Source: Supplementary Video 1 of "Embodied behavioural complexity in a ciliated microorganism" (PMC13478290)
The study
The authors film live, unlabelled cells of the marine alga Pterosperma sp. (K-1082), a single-celled swimmer with a cell body about 10 µm across and four cilia about 67 µm long. They track whole cells at low magnification and, in other movies, cilia at high magnification, to relate cilia movement to cell behaviour.

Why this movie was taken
It is part of the population-level description of free swimming. Many untreated cells are filmed together in a shallow well between glass slides, 10-20 µm above the glass, in brightfield with a 10x objective at 100 frames per second. The video is post-processed: cells appear as bright spots on a dark background, with computed trajectories overlaid as coloured lines. There is no fluorescent marker; what the line colours mean in this movie is not stated. Single panel; printed clock in ms, running from 0 to about 3 s; scale bar 100 µm. The file repeats many frames, so use the clock for timing.

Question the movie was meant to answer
How do individual cells in the population move over time, and how do their speeds and directions compare?

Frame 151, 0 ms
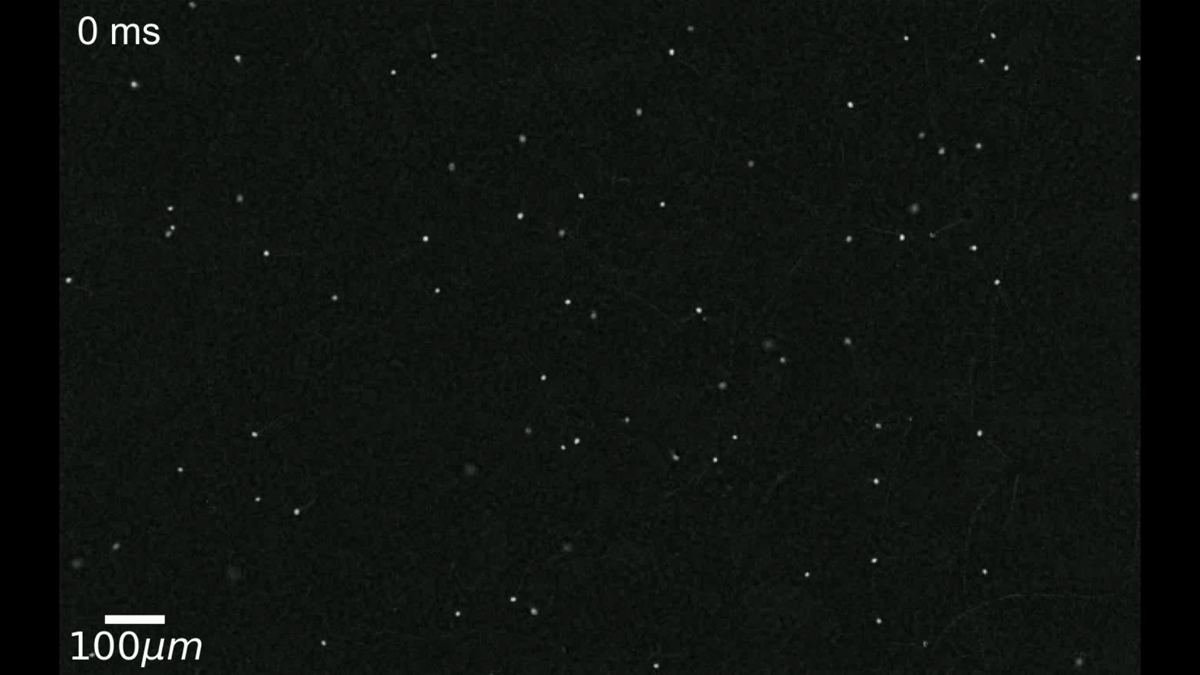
Pterosperma is a single-celled green alga that swims with four cilia, each several times longer than its roughly 10 µm body. In motile cilia generally, dynein motors slide neighbouring microtubule doublets, and the axoneme turns that sliding into bending waves. At this size viscosity dominates, so a cell coasts almost nowhere once its cilia stop. Each cell's path is therefore a nearly immediate readout of its ciliary activity: speed reflects how hard and how coordinately the cilia drive, and a turn probably reflects a change in their beating or arrangement. The experiment asks how these behaviours vary among untreated cells swimming freely.

At clock zero, some 70-80 cells are scattered as separate bodies across a field about 1.8 mm wide, with no obvious aggregation. Most lie farther apart than a cilium's length, but about a third have a neighbour within it and could touch if they share a depth. Sharp and blurred cells appear together, so the population probably occupies several depths. Individual cilia cannot be told apart, but faint lines 50-70 µm long attached to some bodies are probably resting cilia held out together; longer, detached streaks are more likely processing residue. No tracks are drawn yet, so this single frame cannot separate swimmers from resting cells.

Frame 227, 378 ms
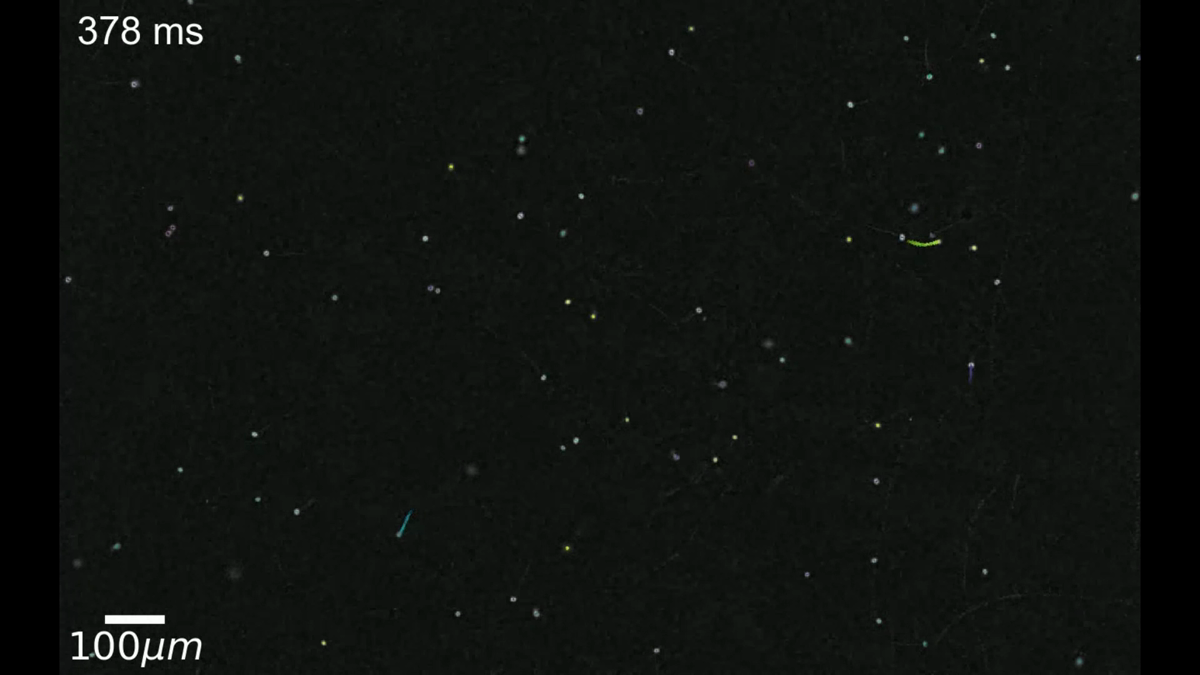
The population is mostly at rest, with a few cells breaking out in brief, fast darts. Most cells hold position for 378 ms, so ciliary thrust is probably absent or balanced. In the study's own high-magnification films, a stopped cell holds its cilia out still, whereas a swimmer drives its body ahead of a beating ciliary bundle. One cell starts by 268 ms, peaks near 6 mm/s by the printed clock and fades to about 2 mm/s by 378 ms, after more than 450 µm. It crosses over one resting cell by 328 ms and skims another by 358 ms, yet neither has moved, so a close pass gives no instant start. Its wavy path probably reflects body wobble driven by the beat, though sampling is too coarse to read beat frequency.

Another cell covers over 200 µm by 68 ms, then slows progressively and settles beside a resting neighbour. Inertia cannot carry it that far, so its cilia probably kept driving with fading thrust, or changed their stroke. A central cell doubles back sharply before arcing away, suggesting a rapid switch in ciliary arrangement or beat. Dart headings differ and starts are staggered, which argues against bulk flow or one shared trigger; individual cells probably start these bursts.

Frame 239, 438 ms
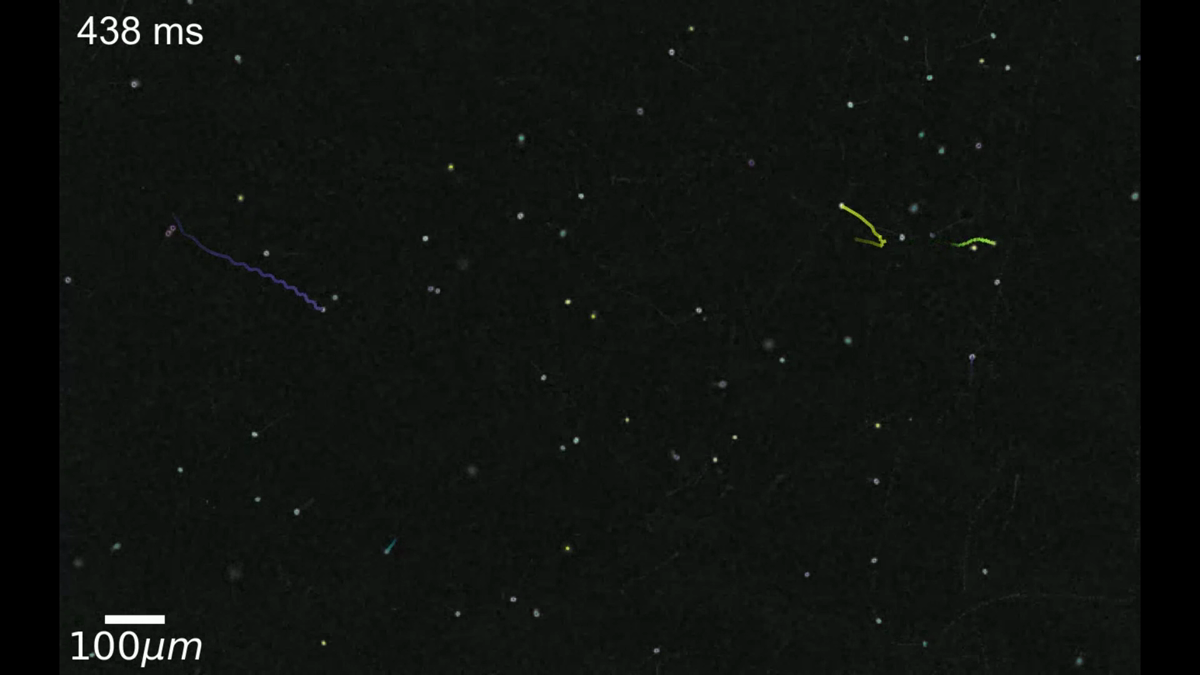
Two cells that were holding position launch themselves, while the first long-distance runner keeps losing speed. The fastest was parked near a pair of neighbours until 388 ms, then covers roughly 320 µm by 438 ms, near 6 mm/s by the clock. Its pair stays put, which supports individual triggering. Its path bends at first, then settles into a regular wobble, probably as its cilia lock into a steady beat. About two wobbles fit in each 10 ms clock step, which 100 frames per second could not record, so the clock probably understates elapsed time. In the study's high-magnification film a swimmer wobbles about 80 times a second and moves at about 0.6 mm/s. True speeds may therefore be about tenfold lower; clock speeds are safest compared with one another.

The other starter is a cell that the earlier runner crossed about 60 ms before, so a delayed response is possible. It goes about 60 µm, then reverses by some 140° and leaves faster, within ciliary reach of a resting cell. A rapid change in ciliary beat or arrangement would explain the reversal.

The earlier runner slows from about 2.4 to 1 mm/s, a graded fading of thrust rather than coasting. It passes about 15 µm from a resting cell that does not start, so proximity alone is not enough.

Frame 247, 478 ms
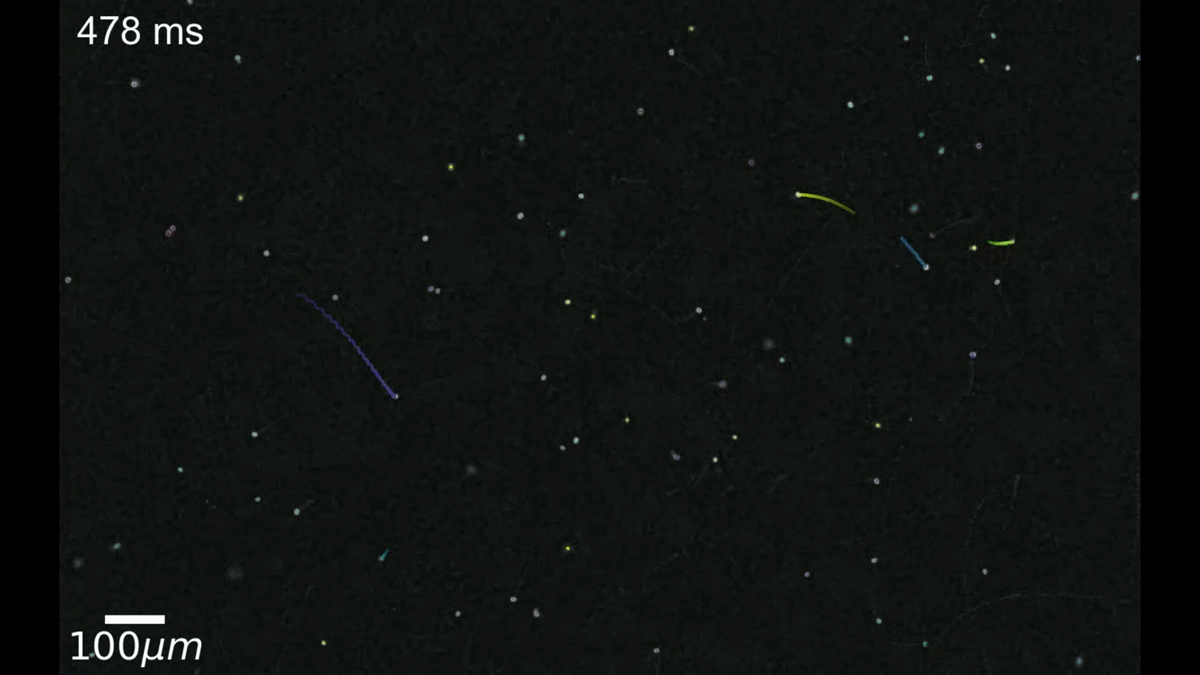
A new cell starts while the swimmers already running mostly lose thrust. The recruit is the resting cell beside the earlier reversal point. It stays put until 448 ms, then swims about 65 µm by 478 ms, near 2 mm/s by the clock. Tens of milliseconds earlier, the reversing cell had turned about 35 µm from its body and some 20 µm from a faint line that is probably its extended cilia, so a ciliary touch or flow disturbance could have triggered it. The first runner had also skimmed it about 100 ms before, without an immediate start. Chance remains possible: the fastest swimmer passed a comparable distance from another resting cell, which has not moved. The two cells leave in nearly opposite directions, so they are self-propelled rather than carried by a shared current.

The fastest cell bends its path steadily and slows from about 5 to 4 mm/s while its wobble shrinks. Its beat is probably changing, although coarse sampling of a fast beat could itself hide the wobble. The reverser now follows a smooth arc, also slowing slightly to about 1.6 mm/s, and the swimmer that was already fading drops to about 0.5 mm/s. This suggests that thrust can decline gradually within a burst, although swimming out of the imaging plane would also shorten the apparent path.

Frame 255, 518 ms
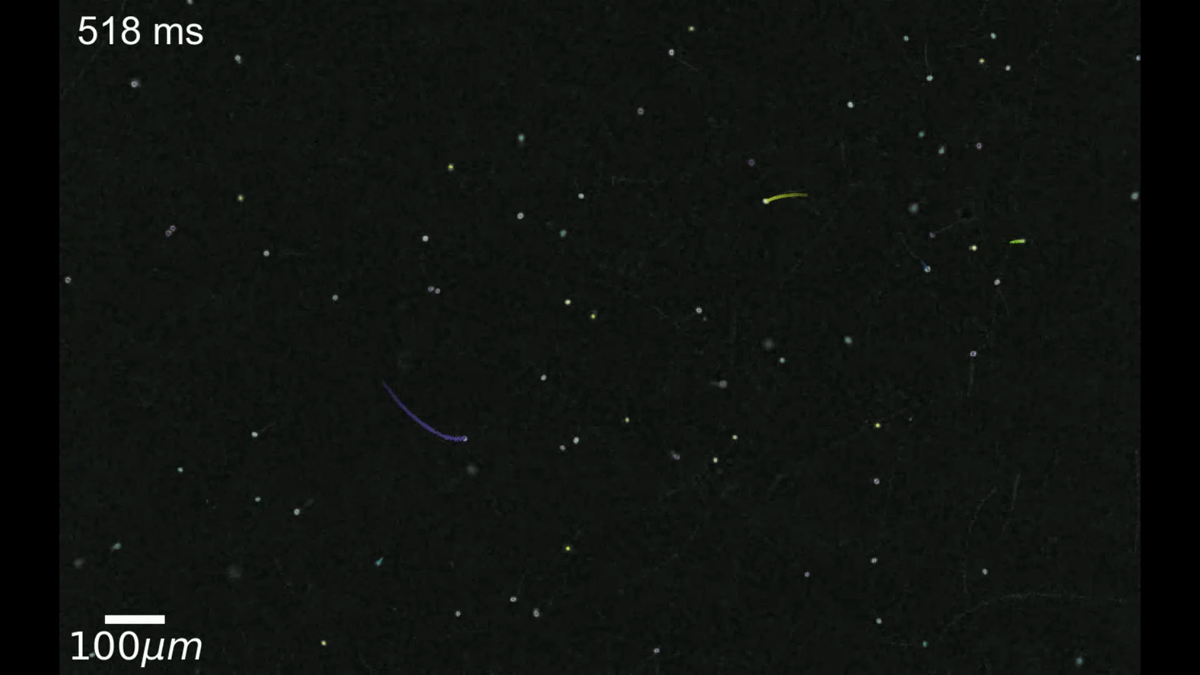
The running cells end their bursts in different ways: one cuts out abruptly while the others fade, and no new starts are clear. The recruit does not move after 478 ms, so its whole dash covered about 65 µm in three clock steps. With no coasting at this scale, its cilia must have lost net thrust within about one displayed step, although the uncertain clock leaves the true duration open. So short a dash would suit a brief response to disturbance, but could equally be spontaneous.

The fastest cell slows from about 4 to 3 mm/s by the clock while its heading swings roughly 50°, and its wobble almost disappears. Its ciliary thrust is probably becoming weaker and less symmetric, although interaction with the nearby glass could also bend its path. It comes within a cilium's length of a blurred resting cell, probably at another depth, which does not start. The reverser keeps turning the same way and slows to about 1.3 mm/s, while the already faded swimmer creeps on near 0.5 mm/s.

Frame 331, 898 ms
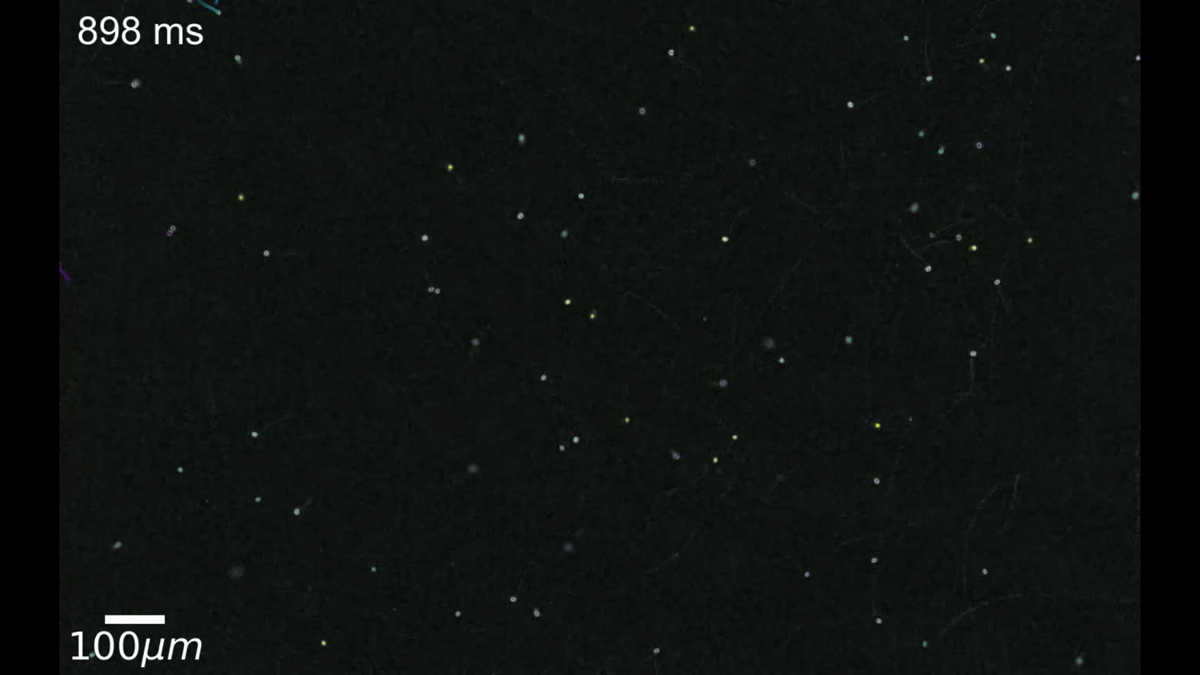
The population turns over its swimmers: the earlier runners come to rest while three resting cells start at different times. The fastest cell hooks through more than a right angle, fades to about 0.4 mm/s and settles out of focus, so its ciliary thrust probably wanes asymmetrically, although movement in depth would exaggerate the slowing. The reverser and the creeping cell also park. The earlier short-dash cell, now still, trails a faint line about 70 µm long back along its path, probably its cilia held out at rest.

One recruit starts at 548 ms, peaks near 6 mm/s by the clock at 568-578 ms, eases through about 3 mm/s and stops some 450 µm from its start. No moving cell lies within one cilium's length as it leaves, so internal initiation is plausible. It passes about 30 µm from the short-dash cell, which stays still, weakening any simple contact rule.

A second recruit makes a small hook at 678 ms and idles along near 2 mm/s, then surges to about 6.5 mm/s at 768-778 ms before easing to about 3 mm/s and leaving the field. Its thrust therefore builds and falls within one burst. A third, resting at the field's edge, leaves between 888 and 898 ms.

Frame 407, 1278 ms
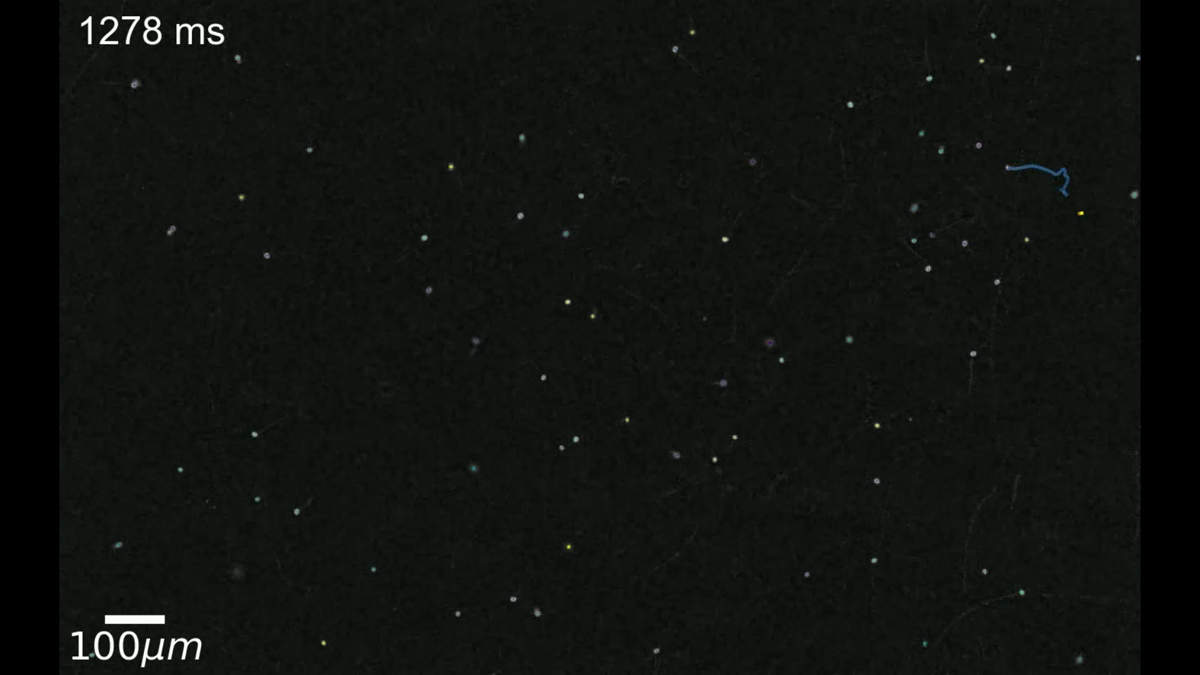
A passing swimmer is followed by movement in two resting cells, but only after a delay. The swimmer makes a hook of about 10 µm at 978 ms before leaving, then skims within about 10 µm of a resting cell that stays put. It runs nearly straight at about 4 mm/s by the clock until 1148 ms, when it comes within roughly 20 µm of another resting cell. A close neighbour shifts about 13 µm at 1168-1178 ms. The approached cell launches only at 1188-1198 ms, when the swimmer is over 100 µm away, reaches about 5 mm/s and slows almost to rest nearly 200 µm off. Touch and wake have passed by then, so a delayed response, a prod from the jerking neighbour or coincidence all fit. Other cells passed at about 50 µm stay put, so any trigger is short-range or depends on the cell's state.

After the encounter, the passing swimmer curves, slows to about 1.5 mm/s, zigzags and doubles back, then surges near 6 mm/s by 1278 ms. Its ciliary beat probably rearranges rapidly and regains full thrust.

Elsewhere, two runs fade to rest through about 1.5 and 0.5 mm/s, whereas a third cell goes from about 2 mm/s to parked within 70 ms, so both graded and more abrupt loss of thrust recur.

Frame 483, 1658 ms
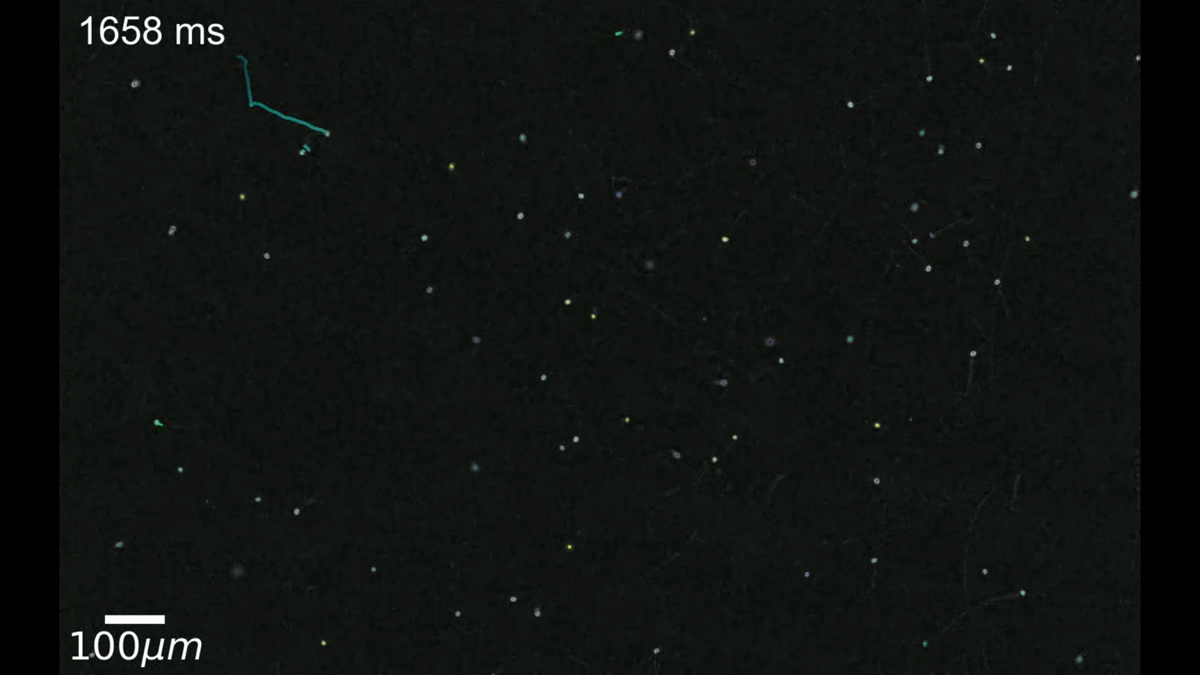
The passing swimmer winds down after its surge, while two resting cells start new darts. It fades along an almost straight path from about 5.5 to 3.7 mm/s by 1348 ms on the clock, then drops through roughly 2.7, 1.6 and 0.7 mm/s as its path becomes sinuous and doubles back before stopping. Its cilia probably lose power and symmetry together. It passes about 35 µm from two resting cells that stay put, so short-range passage alone does not ensure a start.

One recruit, with no swimmer nearby, covers at least 150 µm between 1528 and 1588 ms, fading from about 4.5 mm/s, then barely moves, suggesting a spontaneous, brief burst. The faint line of about a cilium's length beside it at rest disappears as it swims, as expected if resting cilia are drawn into a beating bundle.

Another hooks slightly by 1618 ms and leaves at 2-3 mm/s. At about 1640 ms it turns by some 55° and emerges near 7 mm/s with no visible neighbour at the corner, so ciliary rearrangement and stronger thrust probably go together. It passes about 35 µm from a resting cell, which shifts some 12-14 µm in the same 10 ms step, perhaps nudged by flow or cilia, or by its own brief stroke.

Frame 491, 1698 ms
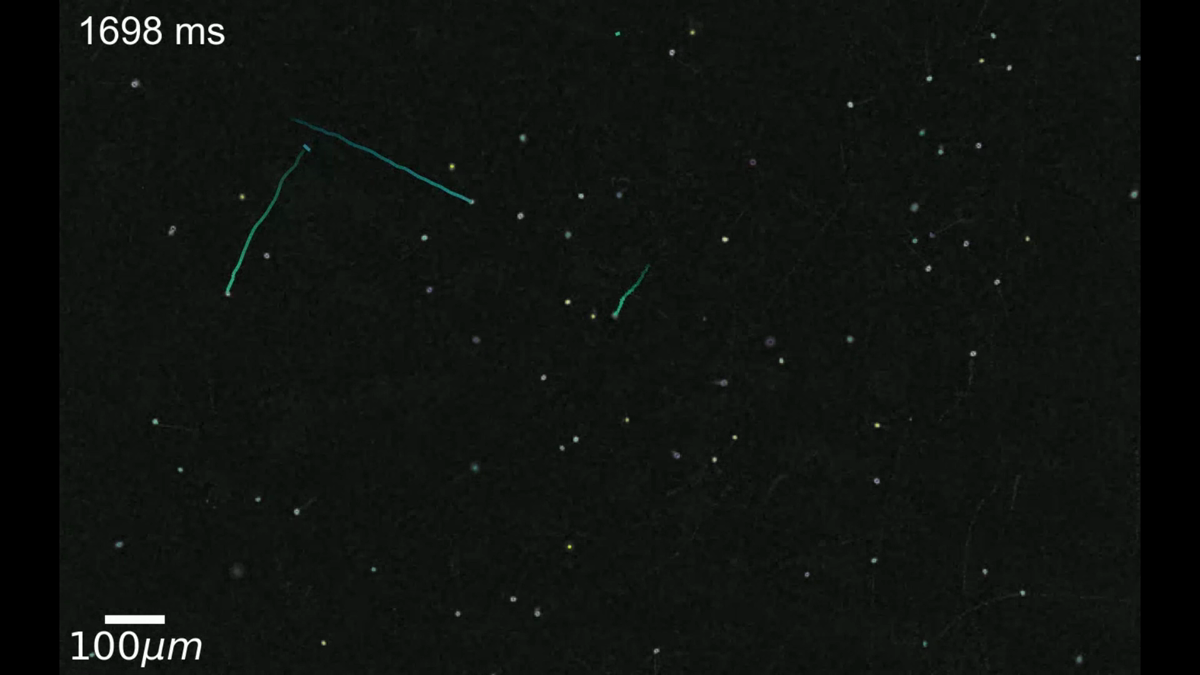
A cell near a passing swimmer now becomes a full runner, giving the best-timed case so far for an encounter-triggered start. The 12 µm shift noted at 1658 ms now looks more like launch onset, or a nudge just before it, than passive displacement alone. By 1668 ms the recruit swims at about 7 mm/s by the clock, almost perpendicular to the passer's heading and away from its path, so its own cilia supply the thrust. In another marine green alga, Pyramimonas octopus, contact with a single flagellum can be enough to start a resting cell (PMC7616082). Touch or flow could have provoked this escape-like dart too, though coincidence remains possible.

The passer itself runs almost straight after its sharp turn, easing from about 7.6 to 6 mm/s; the recruit also slows, to about 5.5 mm/s. Each passes within roughly 40 µm of another resting cell without starting it, so responsiveness probably varies with cell state or depth.

A distant blurred cell starts with no swimmer nearby, moves about 100 µm and fades from 3.6 to 1.2 mm/s, suggesting a spontaneous burst with waning thrust, although movement in depth could contribute.

